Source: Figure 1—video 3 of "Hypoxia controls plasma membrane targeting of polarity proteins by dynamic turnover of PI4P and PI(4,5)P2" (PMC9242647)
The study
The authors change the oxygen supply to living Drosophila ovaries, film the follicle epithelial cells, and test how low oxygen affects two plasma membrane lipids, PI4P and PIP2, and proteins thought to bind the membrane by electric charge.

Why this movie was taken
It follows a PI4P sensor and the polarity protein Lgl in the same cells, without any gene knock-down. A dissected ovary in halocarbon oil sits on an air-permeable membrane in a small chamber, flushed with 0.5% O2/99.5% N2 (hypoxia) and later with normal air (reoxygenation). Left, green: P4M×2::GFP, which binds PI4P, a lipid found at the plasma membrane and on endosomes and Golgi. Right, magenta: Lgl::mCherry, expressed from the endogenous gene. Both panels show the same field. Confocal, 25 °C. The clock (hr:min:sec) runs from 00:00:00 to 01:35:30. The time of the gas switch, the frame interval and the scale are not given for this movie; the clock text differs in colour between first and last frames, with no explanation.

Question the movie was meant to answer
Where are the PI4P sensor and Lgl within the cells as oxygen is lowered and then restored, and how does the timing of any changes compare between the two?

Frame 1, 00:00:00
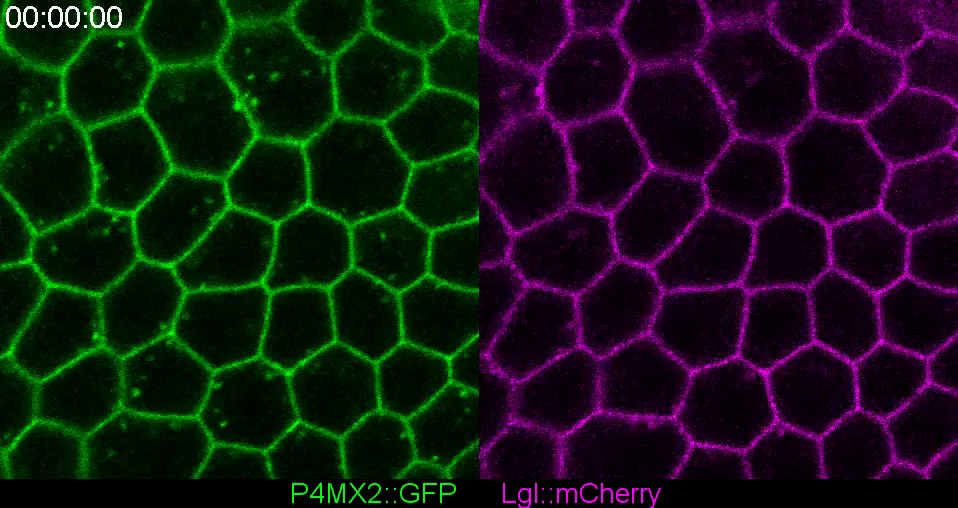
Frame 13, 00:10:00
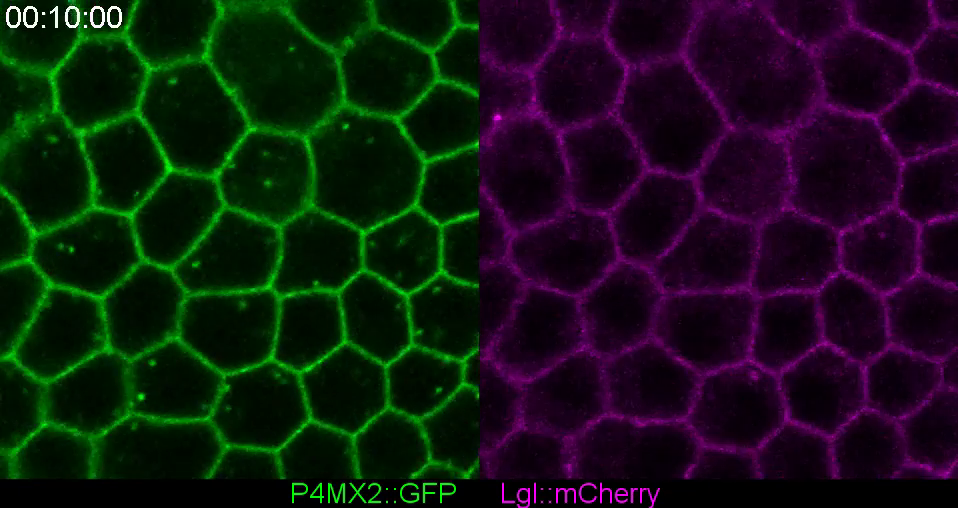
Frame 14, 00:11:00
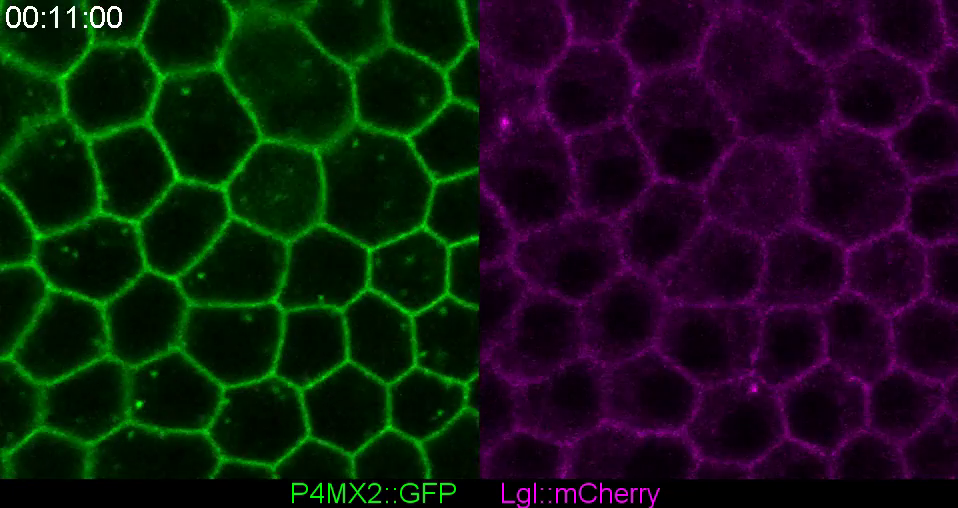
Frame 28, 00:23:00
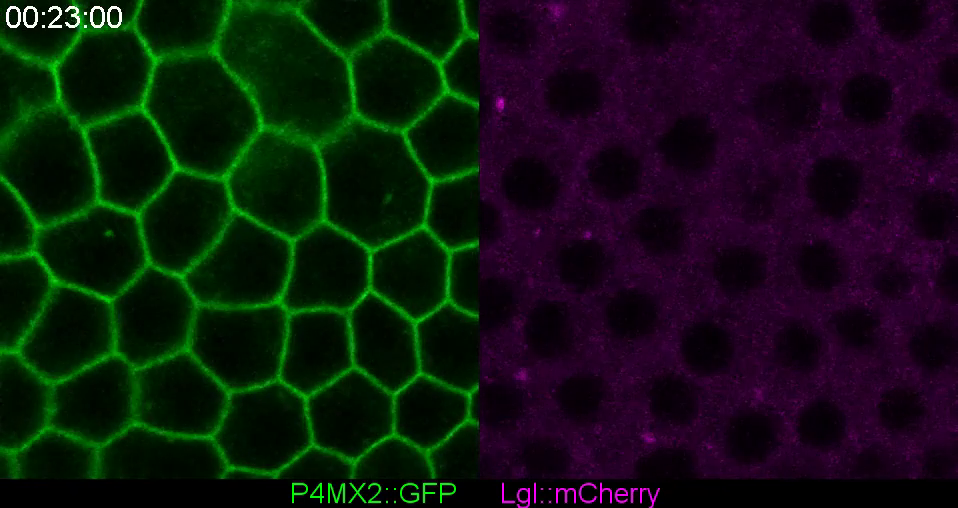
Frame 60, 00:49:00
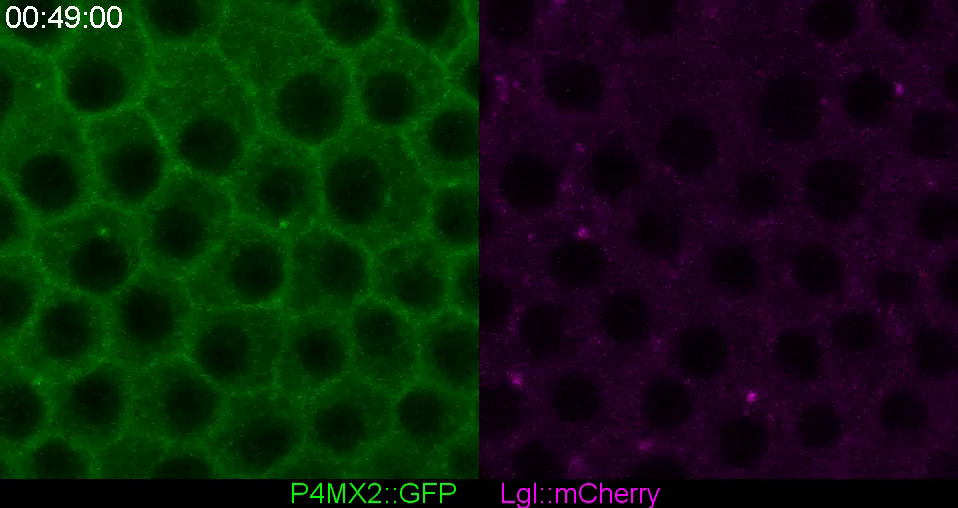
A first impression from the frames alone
Lgl leaves the plasma membrane completely while the PI4P sensor still outlines every cell. Frames: Lgl borders fade most steeply at about 10-11 min and are gone by about 20 min. Its cytosolic haze rises around dark nuclei, while P4M×2 borders stay near starting strength until about 25 min. Known: Lgl's basic stretch binds PI4P and PIP2, and aPKC phosphorylation releases it. Inference: bulk PI4P alone cannot hold Lgl. The steep fall may reflect a cooperative charge threshold, loss of a minor lipid pool, or a shift in kinase/phosphatase balance. The tandem sensor may hide a partial PI4P fall.

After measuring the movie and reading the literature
Lgl leaves membrane before the PI4P sensor
In one film of fly follicle cells losing oxygen, the polarity protein Lgl leaves the cell membrane more than 20 minutes before a sensor for the lipid PI4P does, a real timing difference that the paper already describes and plots.

Lgl and the PI4P sensor both line the sides of follicle cells at the start, and oxygen loss separates them. In this one movie Lgl border contrast halves at 11 minutes and reaches 0.15 at 19, while the PI4P sensor is still near 0.9; the sensor halves at 39 minutes. A ratio index gives 10 and 32 minutes, so the lag is 22-28 minutes. The sensor is not flat: the ratio dips to 0.79 at 11 minutes and recovers. Radial profiles show no sharp Lgl line at 19 minutes. Total Lgl signal holds through 13 minutes as cytosolic signal rises, so Lgl is relocated and not bleached. All 9 of 9 regions fall together, and a field shift at 10-11 minutes does not account for the fall.

Companion movies give one same-cell comparison each: Lgl before the PIP2 sensor (22 and 46 minutes) and the PIP2 sensor before the PI4P sensor (24.5 and 41.5). The three-step order is joined across movies; it was not seen in one cell.

The cause is untested. No movie carries a charge probe, a phosphatidylserine probe or a non-phosphorylatable Lgl. What is supported is that PI4P visible to this sensor does not suffice to hold Lgl. Whether PI4P itself had partly fallen is open: single-domain P4M in another session drops to 0.81 by 12 minutes, then holds near 0.8 at 18 and halves only at 45-50. That weakens, but does not remove, the worry about the tandem sensor. Lgl falls more steeply than the PIP2 sensor (slope 2.4-3.1, one movie), compatible with weak charge binding. Yet both start falling almost together and Lgl declines gradually there, which argues against a sharp threshold. A kinase shift seems unlikely with falling ATP, by inference only.

The core finding is the paper's own. The text says Lgl loss preceded PIP2 and PI4P, Fig 1C prints this movie at 17 minutes, and Fig 1C' plots both curves. The authors explain it by greater dependence on PIP2. Figs 1, 2 and 4 were viewed; Figs 3, 5, 6 and 7 and their supplements were not, and some hold separate curves that could test the order further. Two relevant earlier papers could not be opened. What is added is modest: half-times, checks on completeness and regional synchrony, an indirect sensor comparison and one slope. A charge probe imaged with Lgl, and a non-phosphorylatable Lgl, remain the decisive tests.

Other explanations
1. Sensor under-reporting: the tandem P4Mx2 binds tightly, and probe freed from puncta may refill the membrane (the paper's own reason for a transient rise). About 40% likely to contribute substantially; not exclusive of the main reading. FOR: detected puncta fall from 77 to 34 by 17 min while membrane P4Mx2 is held near 0.9 (about 34 is near the detector's noise floor). Single-domain P4M::GFP begins to fall early: 0.93 at 3 min, 0.86 at 9 min, 0.81 at 12 min. AGAINST as the whole story: it then holds at about 0.8 at 18 min and halves only at 45-50 min, whereas Lgl::GFP in another session is 0.53 at 12 min. Different sessions, low starting contrast, no cell count.
2. Kinase/phosphatase shift (aPKC or Aurora). About 12%. FOR: mitotic release needs phosphorylation of this stretch (PMC4291145). AGAINST, by inference only: falling ATP disfavours kinases. Untested here.
3. Phosphatidylserine loss, or ionic screening or acidification. About 15%; no probe. The paper invokes phosphatidylserine for another Lgl/PIP2 mismatch.
4. Bleaching, focus or the field shift. Below 3%.

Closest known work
Nearest opened: PMC9242647 (source): same movie, claim and plot. Left as new: only half-times, completeness and regional checks, an indirect tandem/single sensor comparison and one slope; no new biology. PMC6020718 (review, passages read): Lgl's basic stretch binds membrane by charge and aPKC phosphorylation neutralises it; no timing against lipid sensors in those passages. PMC4291145 (passages read): Lgl leaves the follicle cell membrane at mitosis through Aurora; same relocalization, different trigger. Not openable: PMC4621827 (Dong 2015, Lgl and hypoxia), which per the source showed reversible Lgl loss and PIP2 depletion; PMC3646512 (Hammond 2012).

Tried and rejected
Bleaching, focus change and the 10-11 min shift: rejected as causes. Incomplete Lgl loss: residual 7-10% contrast is mainly the nuclear-exclusion gradient. Patchy release: rejected, 9 of 9 regions at 0.30-0.46 at 11 min. Lower-affinity sensor leaving with Lgl: not seen, but only indirectly, and single P4M does show an early partial fall. P4Mx2 in Fig1-video1 also dips early, to 0.85 at about 4 min, then recovers to 0.98, so small early sensor dips are not specific to Lgl release. Puncta counts after 50 min and PIP2-movie contrast after about 60 min are noise-dominated and unused. Mosaic movies: rough, with a hand-set red threshold and a residual floor of about 0.32 for Lgl::GFP.

